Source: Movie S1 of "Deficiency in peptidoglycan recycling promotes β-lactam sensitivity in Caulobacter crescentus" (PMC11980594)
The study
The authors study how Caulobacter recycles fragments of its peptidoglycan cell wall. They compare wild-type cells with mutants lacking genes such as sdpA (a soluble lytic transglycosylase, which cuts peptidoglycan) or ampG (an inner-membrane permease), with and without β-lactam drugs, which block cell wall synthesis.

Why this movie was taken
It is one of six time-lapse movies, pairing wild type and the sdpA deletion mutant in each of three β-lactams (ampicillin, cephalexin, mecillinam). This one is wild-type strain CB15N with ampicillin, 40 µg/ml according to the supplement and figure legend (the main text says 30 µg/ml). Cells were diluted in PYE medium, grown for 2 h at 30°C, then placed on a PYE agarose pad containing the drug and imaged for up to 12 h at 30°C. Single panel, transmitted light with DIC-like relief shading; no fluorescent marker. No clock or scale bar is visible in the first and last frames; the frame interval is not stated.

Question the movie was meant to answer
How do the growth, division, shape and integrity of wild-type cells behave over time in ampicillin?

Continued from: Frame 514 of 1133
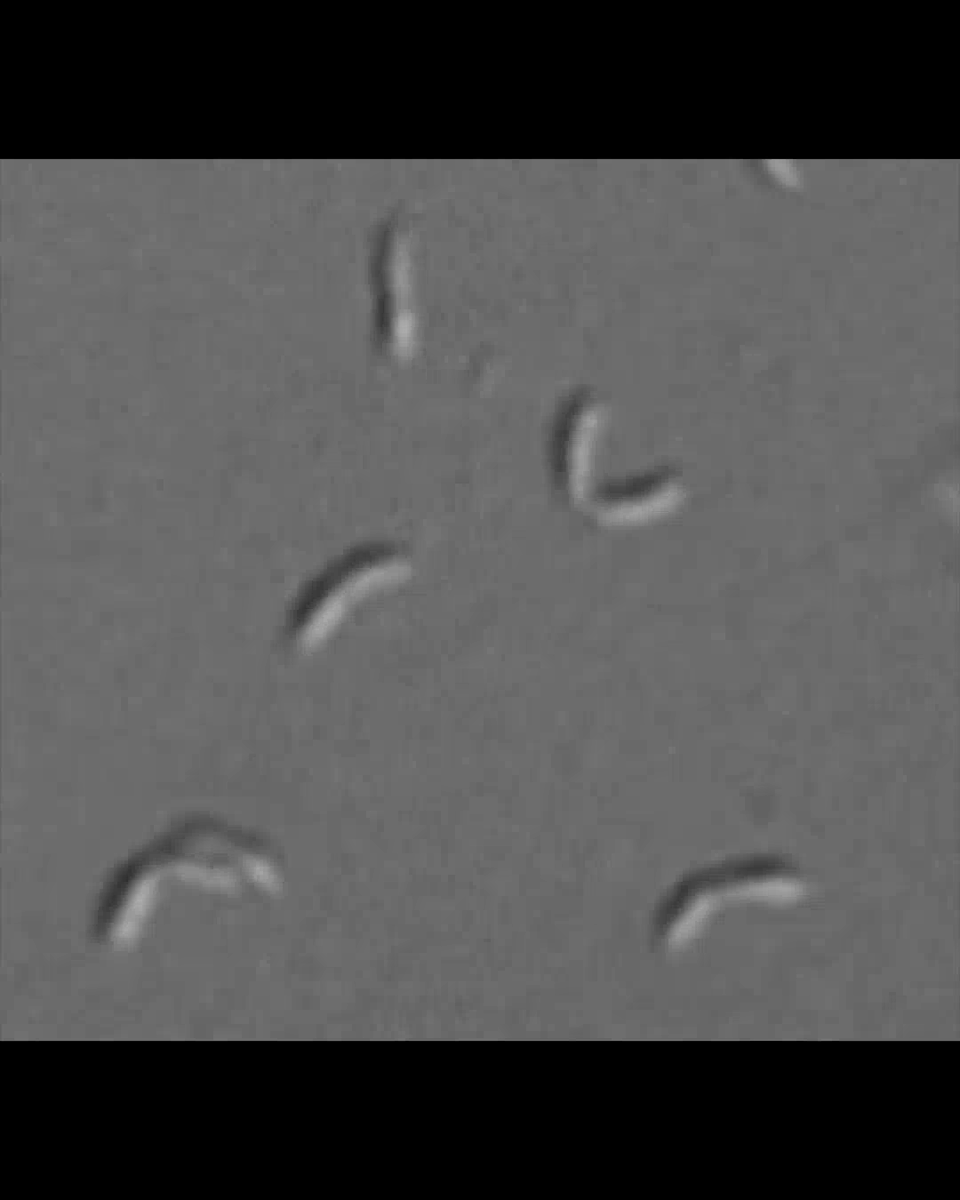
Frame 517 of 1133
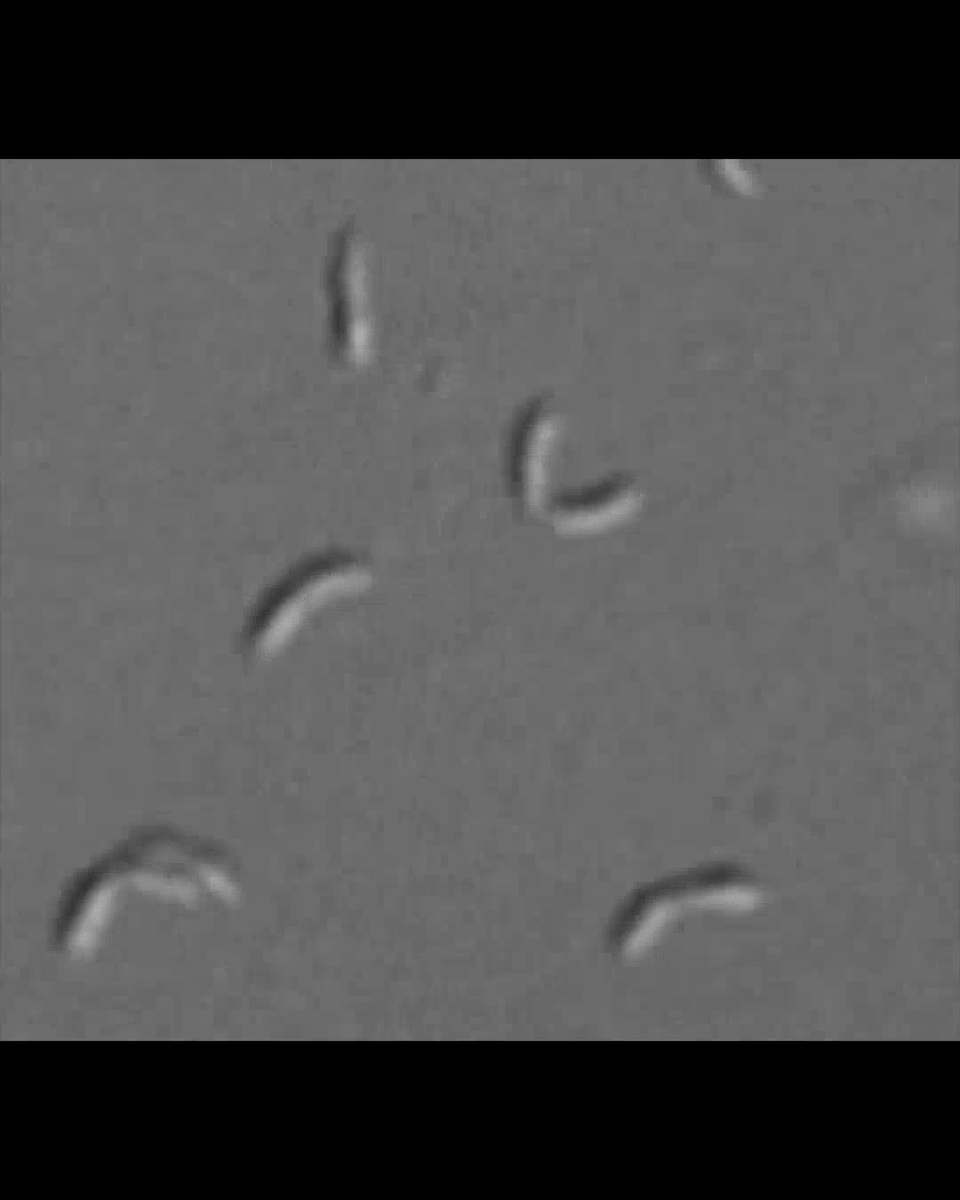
The cells show no clear biological change over this interval, which would be only about two minutes if the frames span 12 h evenly. All of them, including the separated daughters, jump together by the same amount in one step. That is a shift of the field, and it says nothing about motility or about whether the two arms of the strongly curved cell are still joined.

That cell remains the best candidate for the next division. Its arms meet at a sharp corner with a narrow break in the bright face, slightly crisper after the jump. A small focus change came with the jump, so this cannot be counted as further constriction. The arms keep their angle and have not slid apart, so the last wall and membrane link may still hold, or closed daughters may simply be held in place by the agarose.

No cell bulges or loses contrast, so there is still no sign of lysis in ampicillin.

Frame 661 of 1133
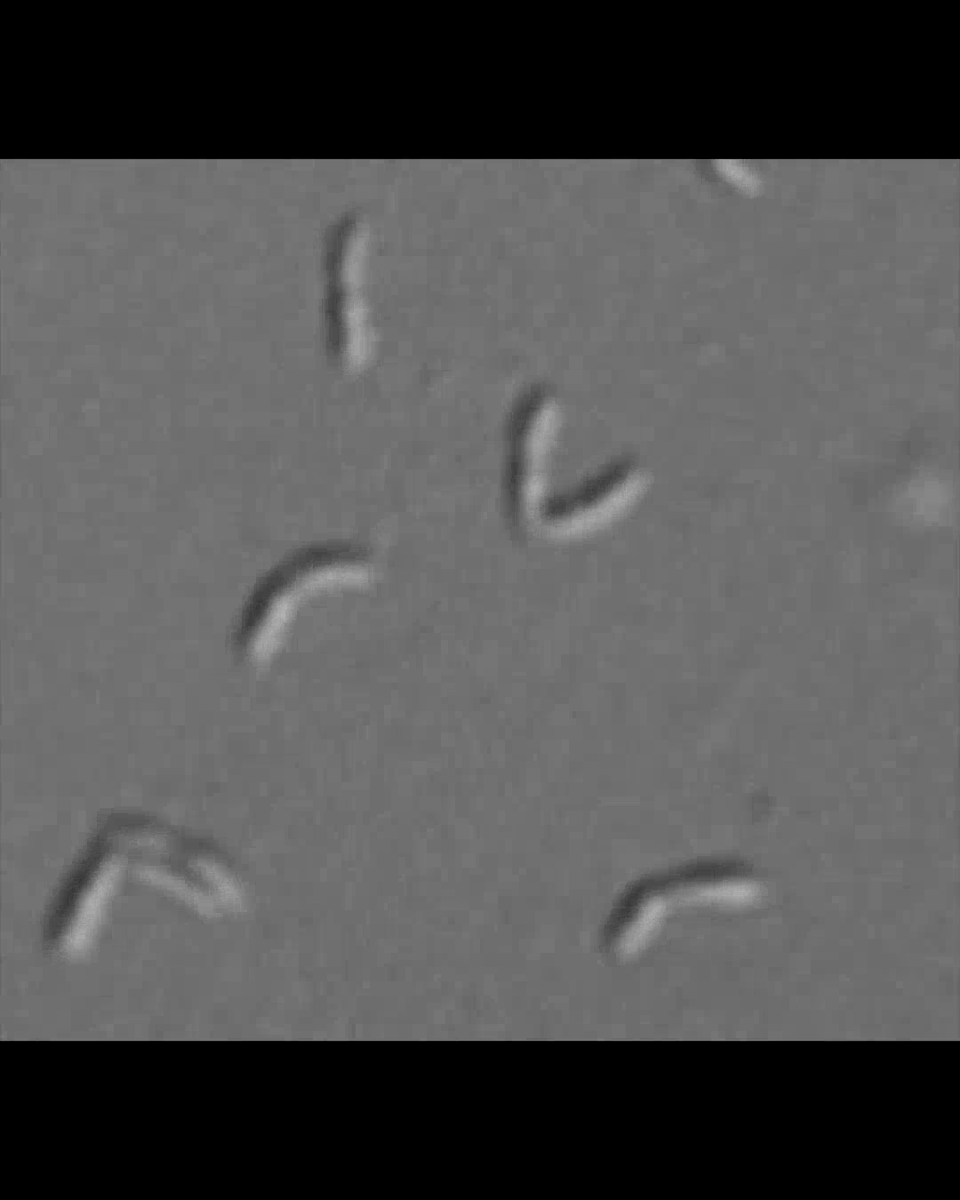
The cells keep elongating in ampicillin, and the uppermost cell now looks committed to division. Its midcell notch persists and deepens from about halfway through the interval, leaving two slightly offset halves, which fits FtsZ-guided constriction. It also lengthens by about 11%. The shortest cell gains more, roughly 20%, as its arc becomes more angular, so a cell without a visible constriction is growing at least as fast as one that has it.

The strongly curved cell does not visibly separate. Both arms lengthen and fold toward each other into a V, its projected area rising by about 30%, while the break at the corner partly fills in. Closed daughters still touching at that corner, or a flexible unfinished division site, would both fold this way as they grow against the agarose.

The separated daughters remain together as the bend beside them becomes a sharp corner, perhaps a new division site or buckling.

Even spacing over 12 h would make this about 90 minutes, so growth is well below a doubling. The rod bodies keep their width and no cell lyses, suggesting that cross-linking still keeps pace with cutting.

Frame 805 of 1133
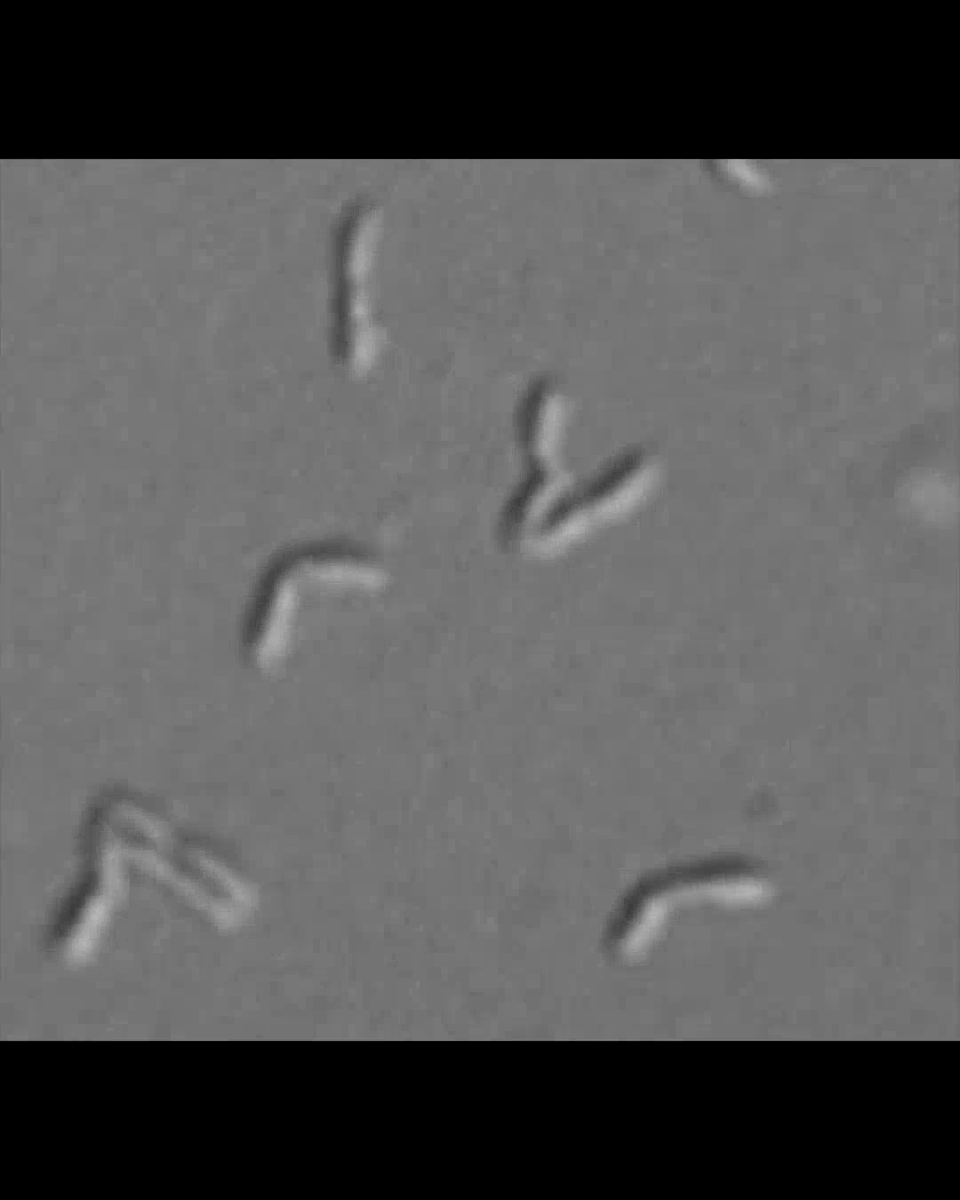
The strongly curved cell is probably starting another division cycle in ampicillin. From about a third of the way in, its longer arm kinks at its own middle, and the kink sharpens steadily until the near half folds toward the other arm. A new midcell site there would suggest the old corner already separates two daughters, although no gap shows; a single chain buckling as it grows against the agarose is the main alternative. The V as a whole keeps growing, probably by 10–20%.

In the separated pair, the longer daughter's free arm also bends, near its sister's end, late in the interval. Contact pressure or a new constriction could explain this. The shortest cell tightens from an arc into a corner, perhaps its first division site. The uppermost cell lengthens by about 12% and stays notched without visibly separating; a second, shallower notch shows within its lower half, beside a faint lobe too weak to tell a new bend from a small bulge or out-of-focus material. The other long cell barely changes.

Sharp bends thus recur without clear ballooning or lysis, so flexible or constricting sites still hold turgor. Growth over roughly 90 minutes, if evenly spaced, remains slow, and septal splitting may lag.

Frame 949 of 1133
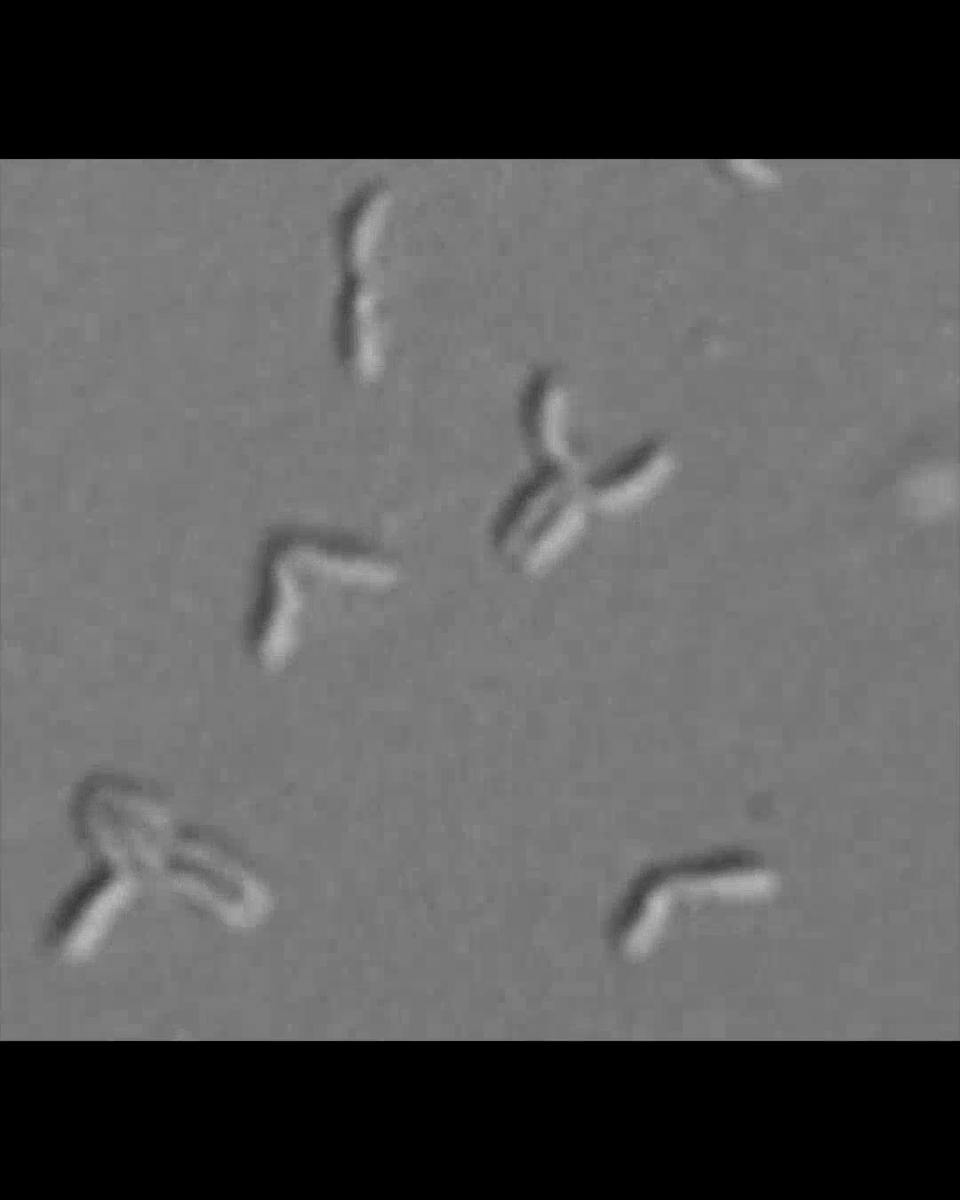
The family descended from the strongly curved cell now divides at a second level in ampicillin. Its other arm kinks at its own middle early in the interval and then hinges quickly, so the two inner halves lie parallel while the outer halves splay apart. Their ends at the old corner become distinct and offset, which favours two separate daughters, each at its own division site, over one buckling chain. Whether the newer junctions are fully split is unresolved.

The shortest cell begins the same sequence: its corner tightens, a dark notch opens on the inner side of the corner, and late in the interval its lower arm kinks at its own middle. That suggests the corner is its first division site and the kink a newer one.

The uppermost cell's midcell constriction sharpens between two tapering halves as it gains roughly 10% in length, consistent with FtsZ-guided pole building. The separated pair's overlapping bodies arch apart, probably as elongation pushes against hinges and agarose. The other long cell barely changes.

Such repeated division sites imply that septal cross-linking still works, with splitting perhaps lagging. No cell clearly balloons or lyses.

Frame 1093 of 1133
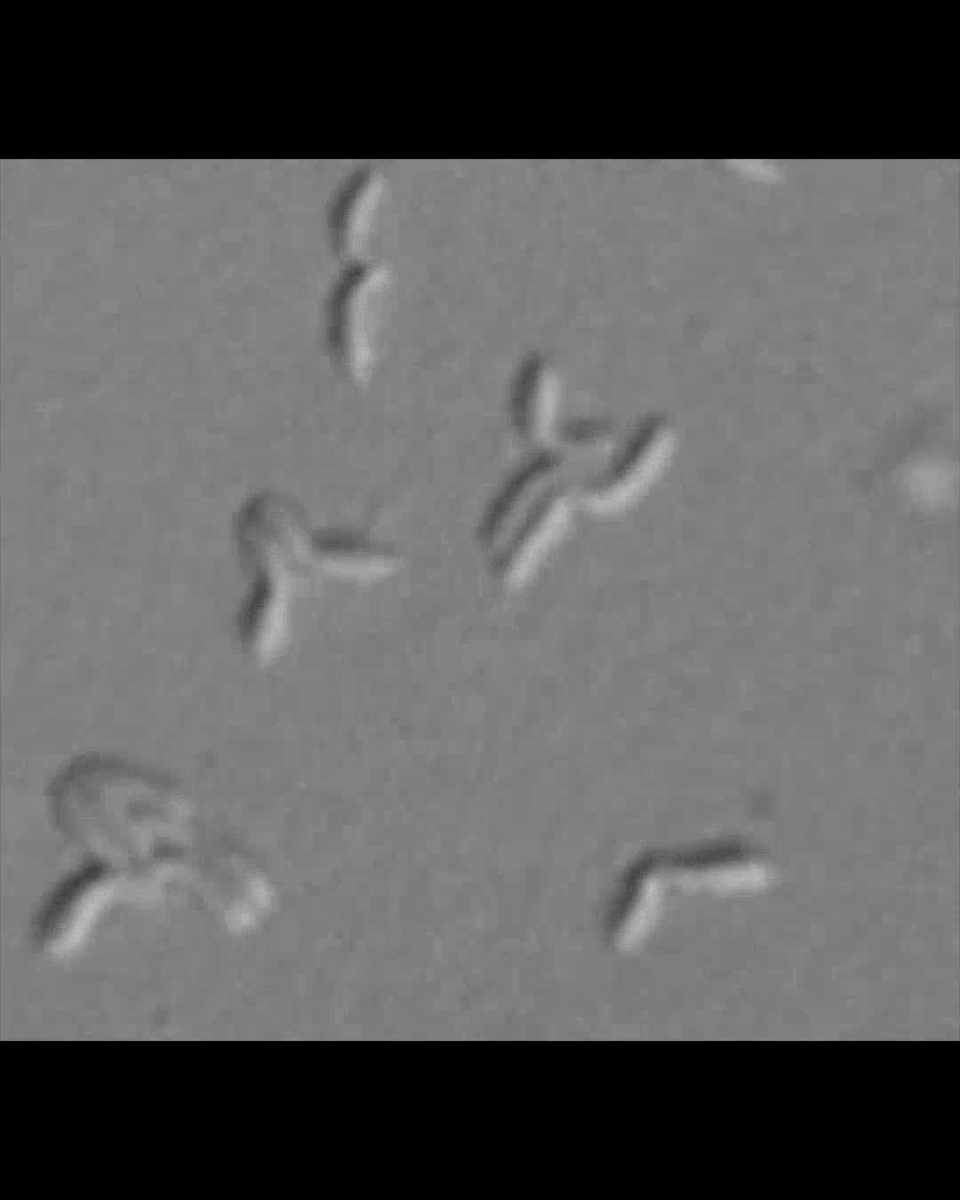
The wild-type cells keep growing and dividing in ampicillin, and the shortest cell's family probably now folds as the strongly curved family did. From about midway a pale, rounded outline pushes out beyond its corner, while both arms stay kinked at their own middles. Inner halves swinging together until they lie side by side would produce this. The outline is no wider than two rods, and its long axis lies near the shading direction, where this contrast weakens even for intact rods, so paleness alone does not show thin wall. Local swelling, with ampicillin reducing cross-linking where wall cutting is most intense, remains possible because the halves are not resolved.

A smaller pale protrusion lengthens steadily at the strongly curved family's central junction, and the arch in the separated pair broadens. Lines inside that arch favour overlapping bodies; the protrusion could be a sliding or newly growing body, or a bulge.

The uppermost cell's two halves become offset, with distinct ends meeting at the constriction, so its new poles are probably nearly or fully closed, though still touching. The central family's parallel bodies lengthen, while the other long cell changes little. The pair's outer arm fades without a sudden collapse, so lysis is not shown.

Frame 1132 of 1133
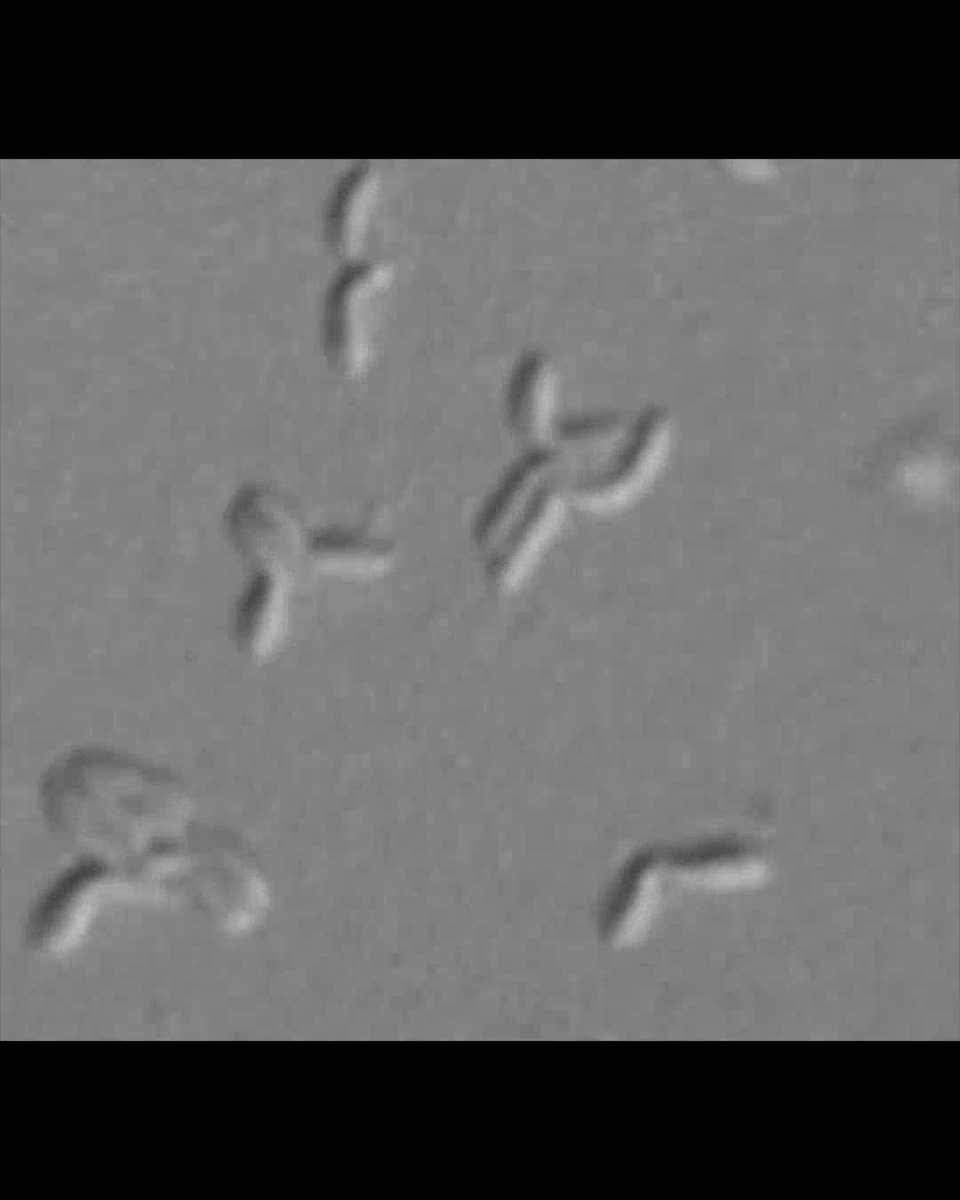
The wild-type cells end the movie still growing in ampicillin, with no visible lysis. The shortest cell's pale dome does not inflate: it leans outward and narrows while an oblique line inside it sharpens, as two folded inner halves lying side by side would look, though the halves are not resolved. The central family's protrusion gradually lengthens toward the neighbouring outer arm until it nearly meets it, with a straight shaded edge more like a rod than a ballooning wall; whether it grows or slides into place is unclear.

The uppermost cell's lower half hooks more sharply beside the junction, so its new pole is increasingly displaced from its sister's, probably as elongation pushes touching ends past each other. In the separated pair, the outer arm gains a broad, rounded, faint outline; overlapping bodies and local wall weakening both remain possible. The other long cell stays bent but unseparated.

Overall, growth and septum building persist while separation lags. BlaA probably preserves enough cross-linking to balance wall cutting, but this movie cannot test that directly.

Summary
Caulobacter grows by cutting its peptidoglycan and inserting cross-linked new strands, first along the body and then at FtsZ-guided division sites. Ampicillin blocks the cross-linking enzymes, while a chromosomal metallo-β-lactamase (PMC10754441), here called BlaA, can destroy the drug. If the frames span 12 h evenly, the five wild-type cells lengthen by 10% or less in the first 1.5 h. The longest cell then bends off midcell and divides between about 3.3 and 4.8 h (frames 310–454). The strongly curved cell folds at a corner by about 5.4 h, and both its arms kink at their own middles by about 10 h, suggesting a second round of division; the shortest cell begins the same sequence by about 10 h. The uppermost cell has two offset, touching halves by the end. Total cell area rises about 2.5-fold and most cells roughly double in length or more, but one long cell gains only about 40%. Late on, pale, wide outlines appear at the shortest cell's corner and in the separated pair. They are more likely folded or overlapping bodies than swollen wall. No sudden lysis is seen.

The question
The movie answers this partly. Wild-type cells keep growing and dividing in ampicillin, and most bodies keep an even rod width (frames 454, 805, 949, 1132). By contrast, wild-type cells in the paper's cephalexin movie elongate into much longer bodies, so septum building seems to survive this ampicillin dose. Growth looks slow beside the roughly 90-minute doubling known from PYE, but without an untreated control or certain frame interval, the cause could be the drug, the pad or the assumed timing. Integrity is clear up to about frame 949. After that, the pale outlines in two families (frames 1093–1132) probably reflect folding but leave local wall weakening possible. Five starting cells are few, and BlaA, SdpA and AmpG activity cannot be seen here. The paired sdpA-mutant movie shows similar folding and growth, so any difference would need counts of many cells.

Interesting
1. Growth differs greatly between cells: the strongly curved cell roughly triples in area and becomes several bodies, while one long cell gains only about 40% and never separates (frames 1 to 1132). This could reflect uneven BlaA levels or prior damage. I am confident of the difference, not the cause. A BlaA reporter, ΔblaA cells and drug-free pads would test it.

2. Sister bodies stay hinged at sharp corners for hours and start new division sites before moving apart (frames 514 to 949). Septal splitting may lag behind septum building, or the agarose may hold closed daughters together. The same folding occurs in the sdpA mutant, so it is not peculiar to wild type. I am moderately confident. A membrane dye, or photobleaching of cytoplasmic fluorescent protein, would show whether they are connected, with drug-free cells as controls.

3. Pale, broad outlines arise where bodies fold or meet (frames 1093 and 1132). Rods lying along the shading direction are pale here even when intact, and the shortest cell's outline is no wider than two rods, so overlapping or folded cells are the better reading; wall yielding where cutting is strongest is not excluded. My confidence in swelling is low. Fluorescent D-amino acids, a membrane dye and z-stacks would separate these.

